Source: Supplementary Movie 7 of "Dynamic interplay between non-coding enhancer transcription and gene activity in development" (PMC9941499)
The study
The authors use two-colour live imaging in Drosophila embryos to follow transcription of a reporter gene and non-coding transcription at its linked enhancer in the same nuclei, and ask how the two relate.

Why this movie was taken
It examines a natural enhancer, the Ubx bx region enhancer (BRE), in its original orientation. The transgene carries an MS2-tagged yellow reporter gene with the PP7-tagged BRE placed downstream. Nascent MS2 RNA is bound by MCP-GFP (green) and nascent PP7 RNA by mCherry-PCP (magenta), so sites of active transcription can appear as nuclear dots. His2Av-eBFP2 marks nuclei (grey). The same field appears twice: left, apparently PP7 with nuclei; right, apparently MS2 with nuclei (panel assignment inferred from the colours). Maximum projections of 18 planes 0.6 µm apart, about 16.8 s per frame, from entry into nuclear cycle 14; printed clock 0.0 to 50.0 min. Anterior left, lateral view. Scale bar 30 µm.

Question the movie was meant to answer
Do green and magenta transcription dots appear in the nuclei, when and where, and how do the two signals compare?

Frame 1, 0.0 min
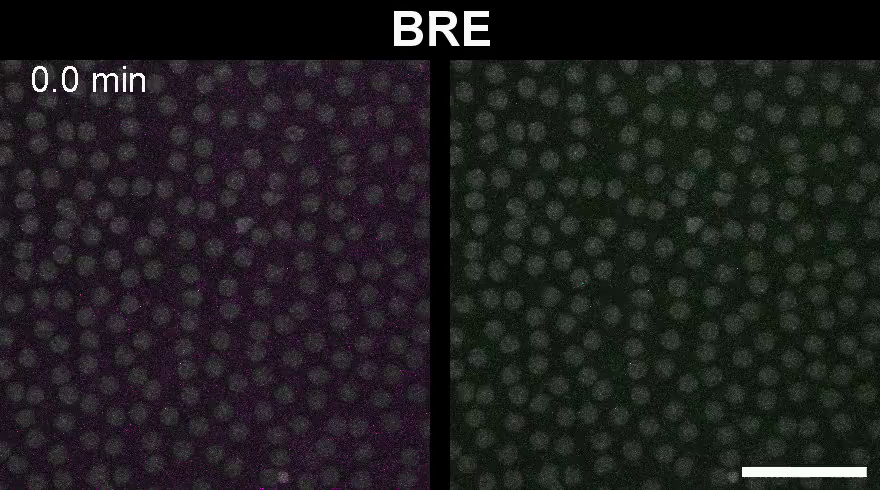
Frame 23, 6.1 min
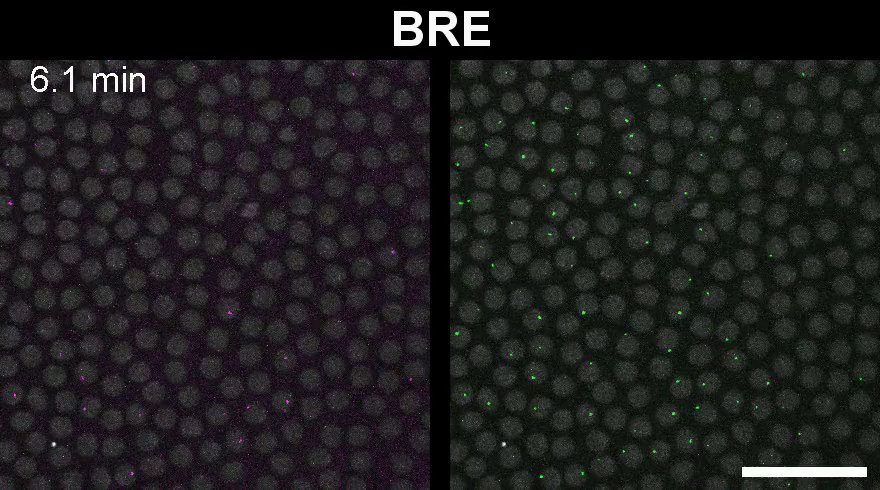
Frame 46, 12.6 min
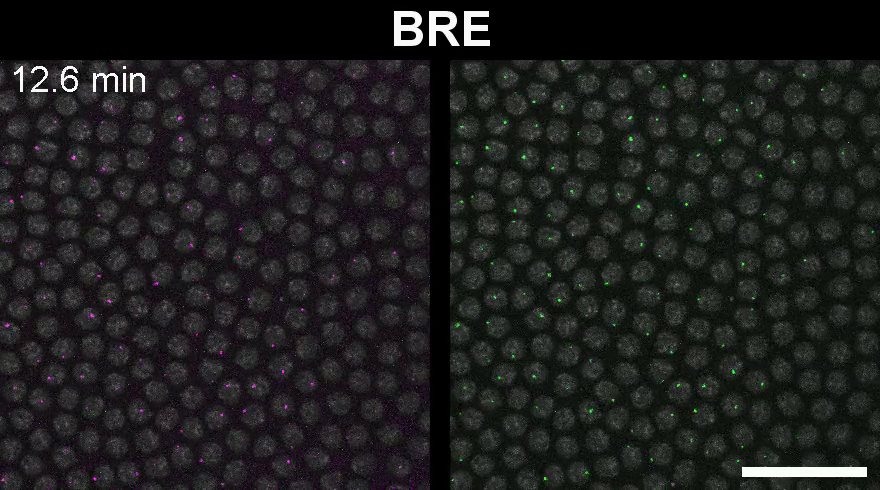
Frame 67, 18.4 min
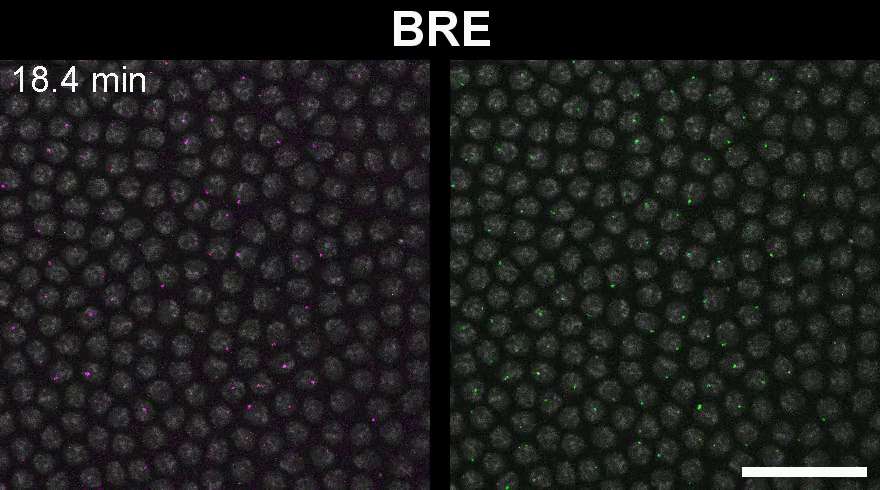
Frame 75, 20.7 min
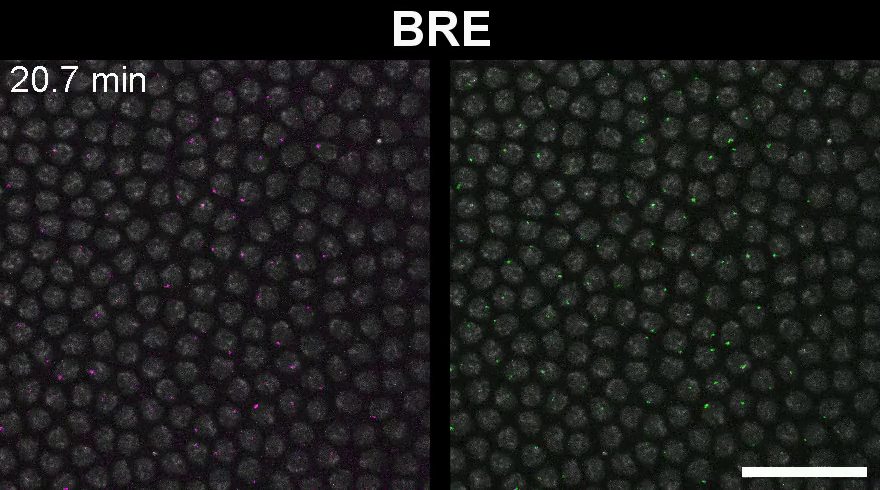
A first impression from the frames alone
A locus runs in reverse order: enhancer transcription for about 10 min, then the reporter. This nucleus carries steady mCherry-PCP from about 4 min with no MCP-GFP focus. PP7 fades by about 15 min and MS2 appears only then. Read-through from yellow cannot easily explain PP7 that comes first. The near hand-off suggests autonomous BRE initiation, with either competition between the two units or chance succession. It is one nucleus, so a PCP aggregate followed by an unrelated yellow burst remains possible.

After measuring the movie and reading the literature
Enhancer signal first, in a few nuclei
In 4 of 183 nuclei of one fly embryo the enhancer-linked RNA signal came on with no reporter signal before it (for about 11 minutes in the nucleus first spotted), whereas in 88 of 132 nuclei it came on about 2.5 to 4.5 minutes after the reporter.

Cause is untested here: no unprojected stack, no second full-resolution BRE embryo and no promoter deletion. The low-magnification BRE movie showed no such nucleus (0 of 94), though its colours are mixed.

What is seen: the first reader was right about the nucleus. Near the posterior edge a bright PP7 focus is on from frame 14-15 to frame 59, while MS2 starts at frame 56. MS2 at the focus over frames 15-53 equals background, 5.46 against 5.41, and rises to 26 later. The foci agree to about 2 pixels, and each nucleus has one paternal reporter allele. It is not alone: 4 of 183 interior nuclei, of 97 with persistent PP7, have PP7 first; 3 survive stricter thresholds. Only 2 of the 4 then show a clear MS2 run at the same place. PCP clumps are unlikely, since 325 nuclei without the array and 306 without a start site show no persistent PP7 focus.

Why it matters: these nuclei break a rule. PP7 onset falls 9-16 frames after MS2 in 88 of 132 nuclei, median 3.4 minutes. Around 364 MS2 onsets PP7 stays low to +6 frames and then steps up between +9 and +15; it falls after MS2 stops. TSSweak and convergent loci lack this lag (1 of 94, 0 of 45). Polymerases running from yellow through BRE into PP7 at about 2.5 kb per minute would give it. This is an inference, about 60%. Three things speak against it: the tandem construct, also sense, shows only a weak change at the expected time (18.2 to 21.1 over 174 onsets); the paper states a terminator follows yellow; and 44 of 132 lags fall outside the window. A delayed BRE start remains possible. The paper's traces show the delay, its heatmaps cannot show order, and its inverted control flips PP7 too.

PP7 that comes first cannot come from yellow if MS2 was truly off. Initiation downstream of MS2, most simply at BRE, is the best reading of the named locus (about 70%). That locus later shows PP7 again 12 frames after MS2 onset.

Competition or hand-off is not supported: the second clear nucleus waits about 24 frames between signals, another has no MS2 run, and the signals correlate positively. Chance succession is enough.

New against the source paper: the order in these few nuclei, and the lag. Enhancer RNA before gene activation is itself known elsewhere.

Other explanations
(1) PCP aggregate or trapped RNA: no persistent PP7-channel focus in 325+306 control nuclei, and MS2 later appears at the same point; but these are different embryos. About 10%; trapped PP7 RNA still needs downstream initiation.
(2) Faint MS2 hidden by display or compression: stack at background, but not excluded. About 15%.
(3) Two foci overlapping in projection: about 2 px match in two nuclei and joint visibility disfavour it; needs the z-stack. About 5%.
(4) Competition or hand-off: not supported. The other clear nucleus has about 24 frames between PP7 ending and MS2 starting, another has no MS2 run, and the signals correlate positively (0.42 at zero lag, 0.58 at +12). However, PP7 is below shuffle just before MS2 onsets (2.6 vs 9.4); that is expected if PP7 needs earlier MS2, but does not by itself exclude exclusion. Chance succession is enough.
(5) For the common lag: yellow fires first and BRE follows after a fixed delay. Not excluded, about 35%. Inverted BRE loses PP7, but Fig. 6c inverts the whole BRE-PP7 cassette, so read-through would also disappear.

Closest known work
Nearest opened: PMC9941499, the source; same construct and imaging, reports co-activation, gives no per-locus order or lag. Left as new: 4 of 183 nuclei with PP7 first, and the ~12-frame lag of PP7 behind MS2. Also opened (passages): PMC13439931, Drosophila eRNA by HCR-FISH and separate MS2 imaging; no two-colour live order in the passages returned. Not opened, abstract only: PMC4370096 (eRNA precedes gene activation at beta-globin after induction, population time course; same order, not single loci); PMC3011013 and PMC12393541 (read-through into downstream units elsewhere). The usual fly-embryo Pol II speed is from memory; checks did not find the paper.

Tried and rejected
Most automatic 'PP7-first' calls (14 with lag <=-10) were edge or noise foci in the gallery and rasters; a fifth candidate at the lower edge was dropped. Competition was tested and not supported. Movie 8 at the low threshold was mostly noise. One script failed on panel width and was rerun. The tandem test for read-through did not give the predicted clear step. No frozen or duplicated frames.

